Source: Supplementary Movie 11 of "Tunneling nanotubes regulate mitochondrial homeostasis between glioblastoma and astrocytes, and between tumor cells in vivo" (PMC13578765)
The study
The authors film cultured human glioblastoma cells to study thin cell-to-cell connections (TNTs), what cytoskeleton they contain, and how mitochondria behave in and around them.

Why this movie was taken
It follows live U251 glioblastoma cells joined by a TNT that the authors class as microtubule-based (actin plus microtubules). Cells carry mito-dsRED (mitochondria, red), LifeAct (F-actin, blue) and GFP-tubulin (microtubules, green). No drug treatment is mentioned. Three panels show the same field: left, the colour merge; middle, the mitochondrial signal in grey, on which the authors add a transparent pseudo-colour overlay to mark mitochondria they annotated by hand; right, the mitochondrial channel in red, with circles that appear to mark tracked mitochondria. Spinning-disk confocal imaging, one frame every 2 min, 39 frames; the clock reads hours:minutes, 00:00 to 01:16. Scale bar 10 µm. The text does not say whether frames are projections.

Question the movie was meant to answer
What happens over time to the mitochondria in and near the connection, and how do they relate to the mitochondria of the connected cells?

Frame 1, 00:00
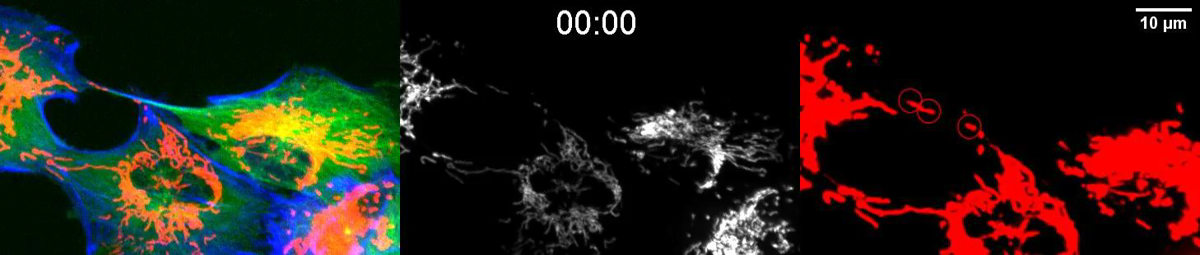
U251 glioblastoma cells are joined here by a tunneling nanotube, a thin membrane bridge carrying LifeAct-labelled F-actin and GFP-tubulin. In cells generally, kinesin and dynein haul mitochondria along microtubules, while fusion and fission constantly join and split the network. A bridge containing microtubules could therefore offer mitochondria a track out of the cell body, although actin-based bridges between these cells can carry mitochondria too. The movie asks whether mitochondria in the connection stay put, shuttle, or cross, and whether they fuse with the networks of the connected cells.

At the start, the nanotube spans the cell-free gap between a cell with a dense mitochondrial network and a neighbour with strong tubulin signal. On the way it touches the actin-rich tip of a third cell, whose tubular mitochondria ring the nucleus. Most mitochondria remain in the cell bodies, but the first cell's network tapers toward the bridge, and three short mitochondria are circled: two almost touching just beyond that taper, and one beside the third cell's tip, right next to that cell's own small mitochondria. They look detached from either end network, although a thin or out-of-focus link could be missed. Because the third cell's tip meets the bridge, which cell supplied each mitochondrion is uncertain, and one frame cannot show direction or transfer.

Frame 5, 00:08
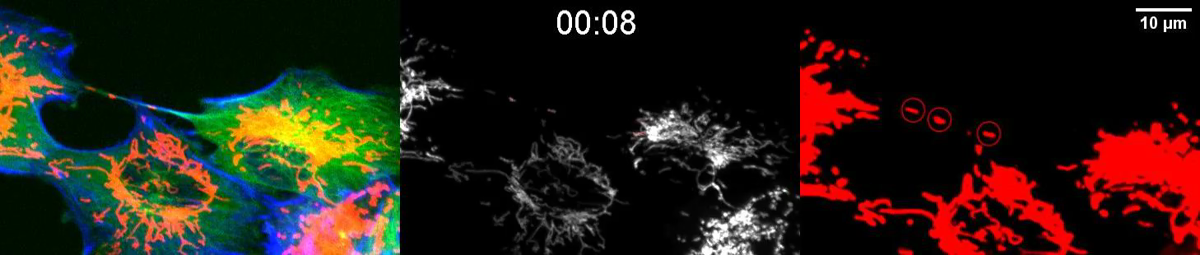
The mitochondria in the nanotube are moving individually, as expected of organelles that engage and release motors rather than cargo swept along together. The one nearest the third cell's tip hardly moves until 00:04, then advances toward the tubulin-rich neighbour, about 3.5 µm by 00:08. The middle one shifts roughly 2 µm the same way by 00:04 and pauses, while the one nearest the first cell wavers with little net progress. These averages are slow even beside the roughly 80 nm/s maximum reported in nanotubes of another cell type [PMC4572865], so pauses or reversals between frames are likely; slight bridge movement may add to them.

The leading mitochondrion first abuts a small mitochondrion in the third cell's tip, and at 00:06 their signals nearly merge, so a brief contact with that cell, or an origin in it, is possible. By 00:08 it has left the tip's mitochondria behind, which favours its lying in the bridge. The first cell's network tip pulls back, widening the gap, and LifeAct in the bridge's first-cell half already weakens faster than at the cell edges. In the neighbour, thin mitochondria reach toward the bridge by 00:06, and one looks separate at 00:08. The authors mark mitochondria at this edge before any tracked one has arrived, so the mark alone does not show delivery.

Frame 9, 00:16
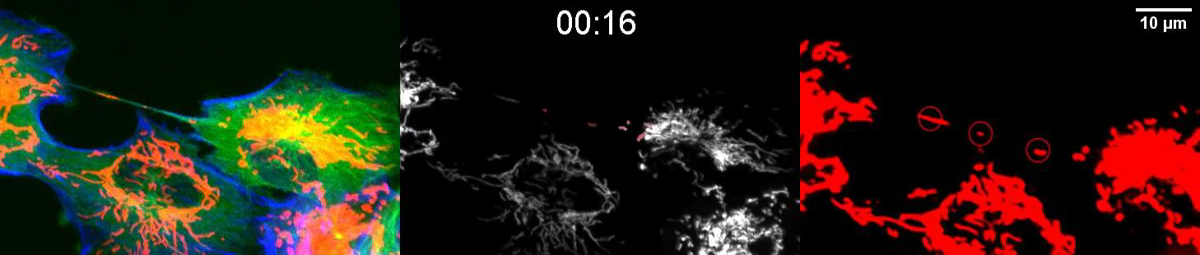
The leading mitochondrion now travels persistently along the nanotube toward the tubulin-rich neighbour, advancing roughly 10 µm in eight minutes without reversing between frames. Its path well past the third cell's tip strengthens the case that it lies in the bridge. This fits motor transport on the bridge's microtubules, probably with many pauses, though motors were not imaged.

Behind it, the mitochondria appear to be remodelling. The middle one stretches by 00:12 and is two pieces by 00:14. The small front piece moves on, while by 00:16 the rear piece and the trailing mitochondrion form one longer body. The simplest reading is fission followed by fusion inside the bridge, but end-to-end contact below the resolution could look the same.

The bridge itself is changing. The third cell's actin-rich tip, which touched it until about 00:14, is coming away by 00:16, and LifeAct in the first-cell half has fallen to about a fifth of its starting level while the cell edges keep most of theirs. Bleaching alone would not do that, so the bridge is probably losing actin, thinning or leaving focus; tubulin there falls less.

The neighbour's network reaches toward the bridge, and by 00:16 two short mitochondria sit ahead of it, probably split from its edge, still about 5 µm from the leading mitochondrion.

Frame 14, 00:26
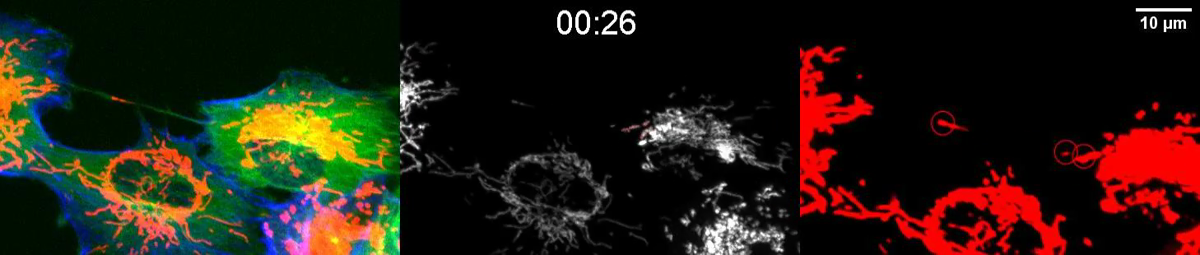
The nanotube is now delivering mitochondria to the tubulin-rich neighbour, one at a time. The leading mitochondrion advances by 00:18, stalls until 00:20, then moves on and reaches the edge of the neighbour's network by about 00:24. By 00:26 it is drawn out into a short tubule continuous with that network. This is the first apparent contact and may be fusion, but the saturated display could also merge organelles that merely touch, and dsRED exchange is not shown.

The small fragment behind it covers about 16 µm in ten minutes without reversing between frames, fastest at the end, and stops just short of the leader. The longer trailing mitochondrion creeps only about 2 µm the same way. Such unequal movement on a shared bridge argues against bulk flow or bridge drift and supports separate motor engagement, with the net direction consistently toward the neighbour. Fission may have freed a small, mobile piece while the longer one remained tethered or poorly driven, but this is a guess.

Delivery continues while the bridge weakens. Once the third cell's tip has pulled clear, LifeAct along the bridge keeps dropping, and at 00:24 both labels almost vanish where that tip had been attached. The trailing mitochondrion lies just behind this faint stretch, which might slow it.

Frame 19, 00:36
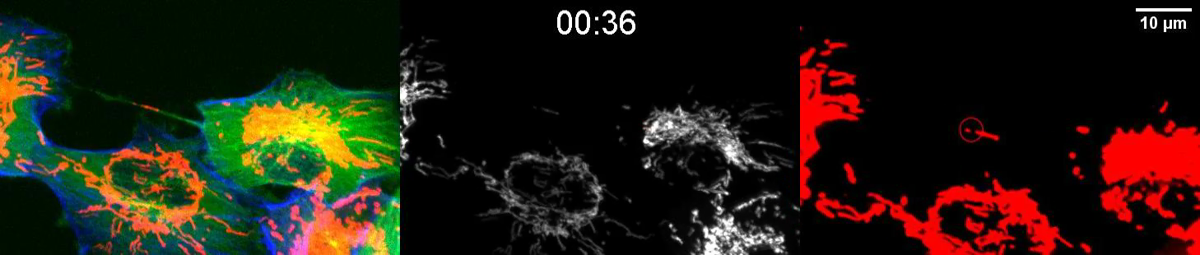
The neighbour appears to take in the second mitochondrion: the small fragment crosses its remaining gap of about 5 µm by 00:28 and becomes indistinguishable from the network edge, where the leader also merges. Fusion is plausible, but crowding in a saturated signal would look the same. Several separate mitochondria persist at this edge through 00:36, so delivered ones may remain or be released again; they cannot be told from the neighbour's own.

In the nanotube, the trailing mitochondrion now progresses 5 to 6 µm toward the neighbour, mostly after 00:28, and crosses the stretch where the bridge had almost vanished, so the track there still works. Its signal parts and rejoins: two pieces at 00:32, and by 00:36 a small rear piece behind a longer front one. This fits repeated fission and fusion, though a thin stretched neck could mimic separation.

A faint second strand splays from the bridge beside this mitochondrion from about 00:30 to 00:34, suggesting that more than one filament or thin tube runs here. No mitochondrion visibly enters the bridge from the first cell. A short rod separates from that cell's network by 00:34, but lies along its margin, away from the bridge.

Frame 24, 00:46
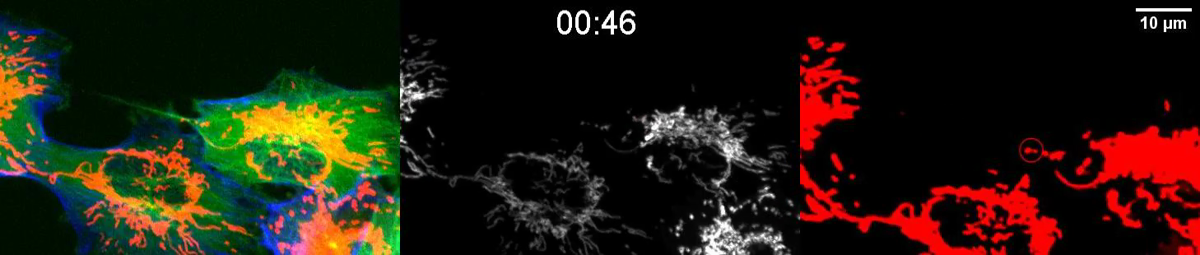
The nanotube is bringing its trailing mitochondrion to the tubulin-rich neighbour, which now extends mitochondria to meet it. The circled rear piece advances about 11 µm in ten minutes, fastest between 00:38 and 00:42, then slows until 00:44 and reaches the bridge's base by 00:46. Bursts and pauses again suggest intermittent motor engagement. The mitochondrion is two pieces at 00:38, one rod at 00:40, and two again at 00:42 with a smaller front piece. That unequal re-division favours real fusion and fission over a stretching neck, without proving it.

In the neighbour, mitochondria at the edge lengthen by 00:44, and a long curved tubule extends toward the bridge's base by 00:46. Small pieces lie between it and the circled mitochondrion, their origin uncertain; no continuous link is visible.

Meanwhile the bridge loses its visible hold on the first cell: by 00:44 both labels fade out several micrometres short of that cell, although GFP-tubulin in the cell bodies stays steady. The far end has become too thin to detect, left focus or let go. A very dim spot just off the first cell's tip at 00:36 creeps about 6 µm along this faint stretch by 00:46. It may be a small mitochondrial fragment entering from that cell, which would qualify my earlier note that none visibly did.

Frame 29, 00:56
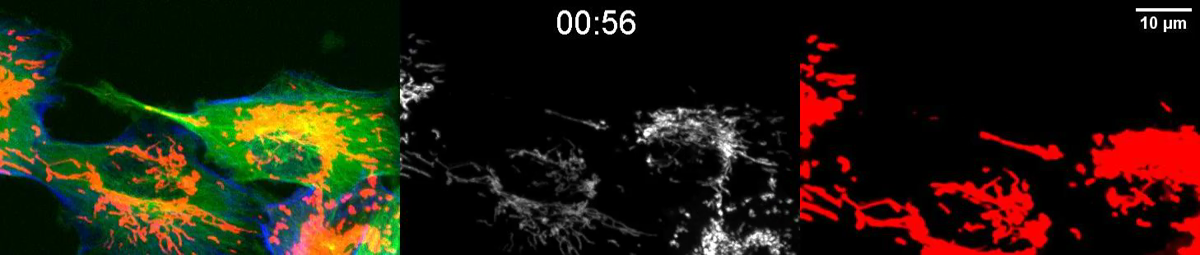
The tubulin-rich neighbour makes apparent contact with the last tracked mitochondrion and then pushes a broad protrusion along the old bridge. This mitochondrion stays near the bridge's base while the neighbour's long curved tubule gives way to shorter pieces by 00:48. By 00:52 these form a chain joining it to the network. The authors' marker changes there and then ends, which more likely closes the track than proves fusion.

Between 00:48 and 00:56 tubulin along the neighbour's half of the bridge roughly triples, while the cell as a whole stays constant. By 00:56 the thin line has become a process about 3 µm wide with a ragged front, and a thin strand again reaches the first cell. In other nanotubes, microtubules grow in from one cell's body [PMC4572865]; the neighbour probably does the same here.

By 00:54 the chain has parted from the network, and a thin piece reaches toward the first cell. By 00:56 it is one rod about 14 µm long inside this process. Fission from the network, fusion and motor pulling could produce this, and part of the rod may be the neighbour's own mitochondria moving out, so traffic is not strictly one-way. End-to-end alignment remains possible.

The first cell's network points toward the bridge and sheds a small piece by 00:50, then retracts. The dim spot ahead wavers without clear net progress.

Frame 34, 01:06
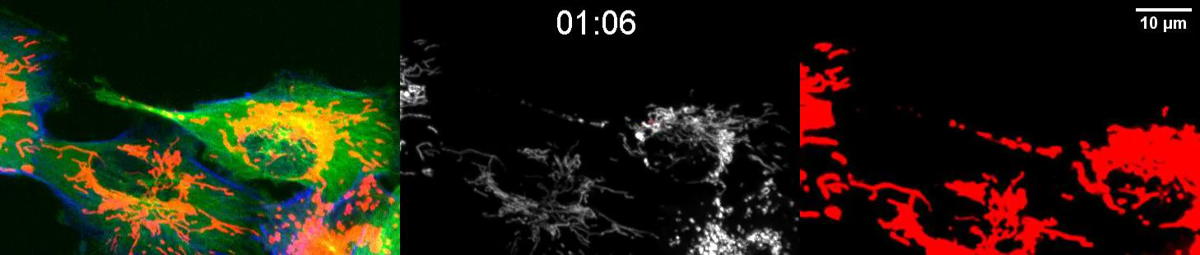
The mitochondria drawn out into the neighbour's protrusion now fragment instead of moving on to the first cell as one rod. At 00:58 the rod parts into a thin piece, about 4 µm farther toward the first cell, and a thicker piece near the protrusion's base. By 01:00 the thicker piece is curved and nearly or fully joined to the tubulin-rich neighbour's network, then stands apart again at 01:02: a brief contact, perhaps transient fusion. The remaining pieces line the protrusion like beads through 01:06, with little net movement, which fits fission, though thin necks too dim to see could still link them.

A few dim specks flicker farther out, near the protrusion's ragged front. One brightens at 01:00 and is gone from that place by 01:02, so none is shown reaching the first cell. The broad, tubulin-filled process ends short of that cell; a thin strand still reaches it up to about 01:04, and by 01:06 only faint fragments remain, so the last connection is probably breaking. What began as a thin bridge now looks more like a protrusion of the neighbour probing toward the first cell.

The third cell extends a tubule about 5 µm toward separate mitochondria by the first cell, away from the bridge; its network is dynamic too.

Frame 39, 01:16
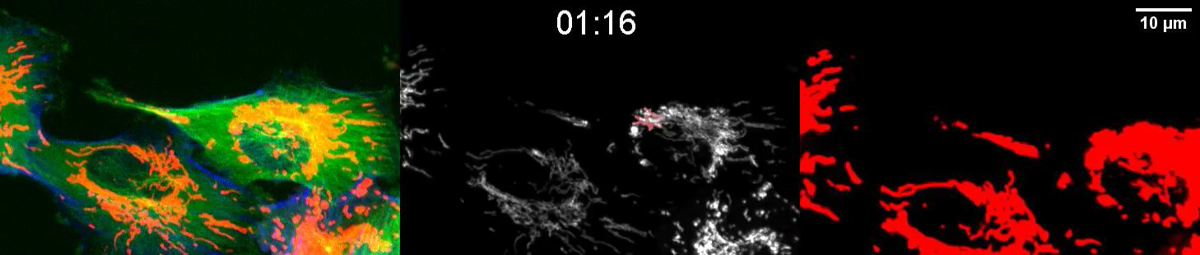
The mitochondria left in the neighbour's protrusion appear to be reassembling rather than moving into either network. The beads stay mostly separate through 01:08, join progressively from 01:10, and by 01:14 form one tapered rod, about 12 µm long at 01:16. Fusion after the earlier fragmentation fits best, though aligned pieces could look continuous.

The tubulin-rich neighbour's network comes within about 1 to 2 µm of the nearest bead at 01:08 and again at 01:12, then draws back. By 01:16 a clear gap holds a separate mitochondrion, so the rod ends the movie apart from that network. The authors' overlay grows at the network's edge, probably marking mitochondria they consider merged there; this is annotation, not independent proof of mixing.

The first cell's network points toward the bridge until 01:10, then withdraws and breaks into short rods. No mitochondrion visibly returns to it. From 01:08 the protrusion ends in a blunt, frayed tip, and by 01:16 about 5 µm of empty space separates it from this cell even in faint signal, so the link has most likely broken, unless a strand too thin to detect remains. Overall, the movie supports two apparent deliveries to the neighbour. The third mitochondrion is repeatedly remodelled and ends, with any pieces it gained, inside that cell's protrusion but outside its network.

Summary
A tunneling nanotube containing F-actin and microtubules links a first U251 cell to a tubulin-rich neighbour and at first touches a third cell's tip. Its mitochondria move individually, change length and approach the neighbour's network. At 00:00 three short mitochondria lie in or near the bridge, their source uncertain. The leader travels to the neighbour and apparently joins its network by 00:24–00:26. A small piece, apparently split from the middle mitochondrion at 00:14, follows and merges there by about 00:28. The rear piece, seemingly fused with the trailing mitochondrion by 00:16, advances in bursts, parting and rejoining, and reaches the bridge's base by 00:46. Meanwhile the bridge loses the third cell's contact (about 00:14–00:18), most of its LifeAct, and by 00:44 its visible end at the first cell. The last mitochondrion joins a chain reaching the neighbour's network at 00:52; then the neighbour pushes a broad, tubulin-filled protrusion along the old bridge, and by 00:56 a rod about 14 µm long lies inside it. This breaks into beads by 01:06 and reassembles by 01:14, still outside both networks. Unequal speeds and pauses fit microtubule motors, which were not imaged. A thin strand reaches the first cell until about 01:04; by 01:16 a gap of about 5 µm suggests the link has broken.

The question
Partly answered. Mitochondria in the connection move mostly toward the tubulin-rich neighbour, and two apparently join its network (00:24–00:28). The third contacts it briefly (about 00:52 and 01:00) and ends in that cell's protrusion, apart from its network (01:16). Along the way, mitochondria appear to divide and fuse inside the bridge (00:12–00:16, 00:32–00:42) and later inside the protrusion (00:56–01:14). The movie does not establish the donor, because the mitochondria are already outside the networks at 00:00, and the leader abuts a mitochondrion in the third cell's tip until 00:06. Nor does it prove fusion: all cells share one mitochondrial label, the display is saturated, and frames are 2 min apart. The authors' overlay already marks the neighbour's edge at 00:06, before any tracked mitochondrion arrives, so it is not evidence of mixing. Distances assume the scale bar belongs to the panel it is drawn on, which is enlarged about 1.25-fold.

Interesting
First, mitochondrial size may influence transport: the small piece covers about 16 µm from 00:16 to 00:26 while the longer trailing body creeps about 2 µm. Confidence is low, with so few organelles. Tracking many against length, and blocking Drp1-dependent fission, would test it.

Second, the connection changes its nature. LifeAct in its first-cell half falls to about a fifth by 00:16, more than at the cell edges, as the third cell lets go; then from 00:48 to 00:56 tubulin in the neighbour's half about triples and the thin line widens to about 3 µm, as mitochondria extend outward. The neighbour may be growing a protrusion along the weakening bridge, taking its mitochondria with it. Confidence is moderate to high for the protrusion, low for the link to mitochondrial direction, since focus shifts and LifeAct bleaching add to the changes. EB3 imaging, which in PC12 nanotubes showed microtubules growing in from one cell [PMC4572865], would give polarity; mild nocodazole would test dependence.

Third, the neighbour's mitochondria reach toward the arriving one (00:44–00:52), and contact is brief. This could be transient fusion with content exchange, or chance apposition. Confidence is moderate for the reaching, low for exchange. Photoactivating matrix GFP in the bridge mitochondrion would reveal mixing; mitofusin loss should prevent it.

